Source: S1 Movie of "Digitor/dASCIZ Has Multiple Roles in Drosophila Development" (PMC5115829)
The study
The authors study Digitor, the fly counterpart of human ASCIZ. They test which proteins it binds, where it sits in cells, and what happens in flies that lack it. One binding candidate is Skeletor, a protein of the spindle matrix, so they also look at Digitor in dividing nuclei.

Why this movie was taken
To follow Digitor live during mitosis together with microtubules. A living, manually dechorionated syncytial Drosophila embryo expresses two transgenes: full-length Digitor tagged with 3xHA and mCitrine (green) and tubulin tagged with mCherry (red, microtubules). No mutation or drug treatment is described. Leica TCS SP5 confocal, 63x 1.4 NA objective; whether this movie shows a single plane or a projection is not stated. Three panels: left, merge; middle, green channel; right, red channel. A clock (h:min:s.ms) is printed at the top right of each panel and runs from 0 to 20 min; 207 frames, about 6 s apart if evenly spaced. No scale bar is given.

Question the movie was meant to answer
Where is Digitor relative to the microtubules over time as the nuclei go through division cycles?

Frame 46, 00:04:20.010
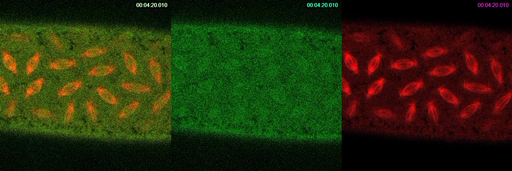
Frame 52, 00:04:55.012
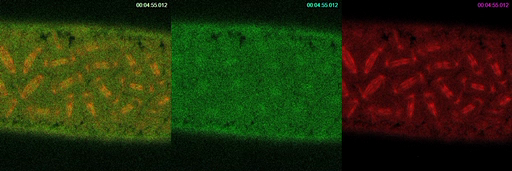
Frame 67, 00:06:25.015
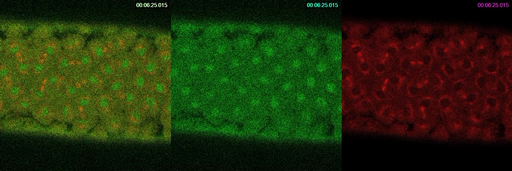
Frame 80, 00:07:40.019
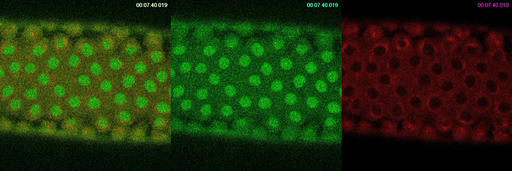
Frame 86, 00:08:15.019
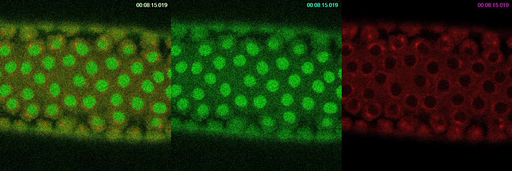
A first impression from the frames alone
Digitor's mitotic residue avoids the metaphase equator, then collects between the separating daughters. Seen, from averages reported in the notes: a diffuse excess of 10-20% over cytoplasm lies in the spindle halves with an equatorial dip. The dip closes as fast elongation begins, and a central peak forms while the outer spindle falls to cytoplasmic level. Both mitoses show it. The peak forms while tubulin is still denser toward the poles, so it does not simply follow microtubules. Inference: chromosomes may displace a soluble or weakly held pool, or the pool may be enclosed by membranes or a matrix and be left between the daughters. A changing spindle-matrix domain is one option and bears on the proposed link to Skeletor.

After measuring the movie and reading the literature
Leftover nuclear protein lingers between separating daughter nuclei
In one fly embryo, a faint leftover of the nuclear protein Digitor is slightly lower at the middle of the spindle at metaphase (16 of 21 spindles) and then highest there as the spindle elongates (21 of 21), but the amount in the middle does not grow, so it looks left behind rather than gathered.

What cannot be decided comes first. The movie has no chromosome marker, no inert fluorescent protein and no perturbation, so the cause of the pattern is untested. The one chromosome test available, a dark shadow moving poleward, was not met: flank minima were neither significant nor steadily moving.

When a syncytial nucleus enters mitosis most Digitor disperses, but a faint excess stays in the spindle region. The source paper reports that excess and credits the spindle matrix (Fig 6). The first reader added that it avoids the metaphase equator and then collects between the daughters.

I tracked 21 spindles, 11 and 10 in two mitoses of one embryo, aligned each to its own collapse and normalised green to nearby cytoplasm. At metaphase the half-spindles stand at about 1.2 times cytoplasm and the equator is 0.05 lower. This dip is in 16 of 21 spindles and is small, but beyond every random-box set. As elongation begins it closes, and a central peak follows in 21 of 21 when the two ends are averaged; with ends kept apart the centre tops both sides in 15 of 19 well-measured spindles. Subtracting the bleed-through bound from the spindle poles leaves the peak but weakens the dip in mitosis 1 (p=0.07). In early elongation tubulin is denser poleward, so green is not copying it; by collapse the two overlap (correlation 0.97-0.98).

'Collects' is not supported. The anaphase centre roughly equals the metaphase half-spindle level, marginally above it in mitosis 1 (p=0.053) and equal in mitosis 2. The summed excess near the equator rose in only 6 of 21 spindles. The whole-spindle sum in mitosis 1 rose slightly, not significantly.

My reading, at about 55%, is that chromosomes displace a leftover pool: they cover the equator at metaphase and leave it at anaphase, so the rest is revealed and shrinks. A generic soluble protein in organelle-poor spindle space would suffice; fly spindles are known to be membrane-sheathed and organelle-poor, and in the nearest work opened, PMC6261614, Ran envelops the spindle after envelope breakdown. A Skeletor-linked matrix domain, about 25%, remains possible, although Digitor is close to cytoplasmic level toward the poles.

What is left as new is the sequence for Digitor itself, in one embryo: modest, and likely generic. Imaging an inert nuclear mCitrine with histone would decide it.

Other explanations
1) Spindle-matrix domain (authors' view, via Skeletor) that reshapes in anaphase: about 25%. For: in vitro binding to Skeletor; same lab reports no barrier to 2 MDa dextran; slow loss during metaphase. Against: the matrix is described as pole to pole, yet Digitor at 8-11 px is 1.04/1.01 while tubulin there is 2.3/1.6. Needed: Skeletor or Megator co-imaging, colchicine; cannot be run here.

2) Central-spindle microtubule or midzone binding: about 12%. For: correlation 0.97-0.98 at collapse. Against: the peak precedes this by 5-6 frames, when tubulin is denser poleward. It could add to the later peak.

3) Red bleed-through: under 5% as whole cause. If all green at metaphase poles were bleed, it is 0.033±0.004 and 0.010±0.010 per unit red; after subtraction the peak stays (+0.056, p=1e-5; +0.064, p=4e-7), but the mitosis 1 dip weakens to p=0.07. Against me: prophase centrosomes (n=146) show green 1.22 at red 2.72; they touch bright nuclei, so this is confounded, not cleared.

4) Noise or misalignment: under 3% for the peak; perhaps 10% for the mitosis 1 dip taken alone. Random boxes, odd/even frames, and removal of poor tracks argue against.

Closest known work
Nearest: PMC6261614 (opened): same lab and kind of embryo. Ran-Venus stays in and envelops the spindle region after envelope breakdown; Cyclin B and Polo are enriched there; ER gathers around the matrix without entering. Same: nuclear-space residue around the spindle. Differs: other proteins; no axial anaphase profile in the passages read (its figures were not viewed).

PMC4114980 (opened): free tubulin about 1.6-fold enriched in the nuclear space of colchicine-treated embryos. Differs: tubulin, arrested.

PMC8491657 (opened): neuroblast envelope persists, excludes vesicles and mitochondria, admits ribosomes, and seals at both ends of the central spindle. Differs: cell type; NLS-GFP reported to leave at prometaphase, which does not by itself support a retained pool.

PMC4331435 (opened): embryo ER sheaths the spindle, follows chromosomes, concentrates at the telophase midzone. Differs: marks membrane, not contents.

PMC10216430 (opened): Dictyostelium NLS-tdTomato; no matching profile in passages read.

Left as new: for Digitor, the dip-to-central-peak sequence, in one embryo, ahead of the central-spindle tubulin.

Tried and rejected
Moving chromosome shadow: not found; my earlier statement that dark flanks move with the chromosomes is withdrawn. Accumulation: not detected (the mitosis 2 sums in a check were NaN and redone). Bleed-through: bounded by poles, but the centrosome test was confounded. Random boxes, odd/even frames, unaveraged spindle ends, exclusion of two poor tracks. Red-threshold segmentation failed late in mitosis 2, hence tracking; 2 of 13 and 10 of 21 tracks were dropped automatically and one more in mitosis 2 by hand. Collapse frames were set by hand from length traces. Searches for an inert-protein control in this embryo and for mitotic ASCIZ returned none that I could identify.

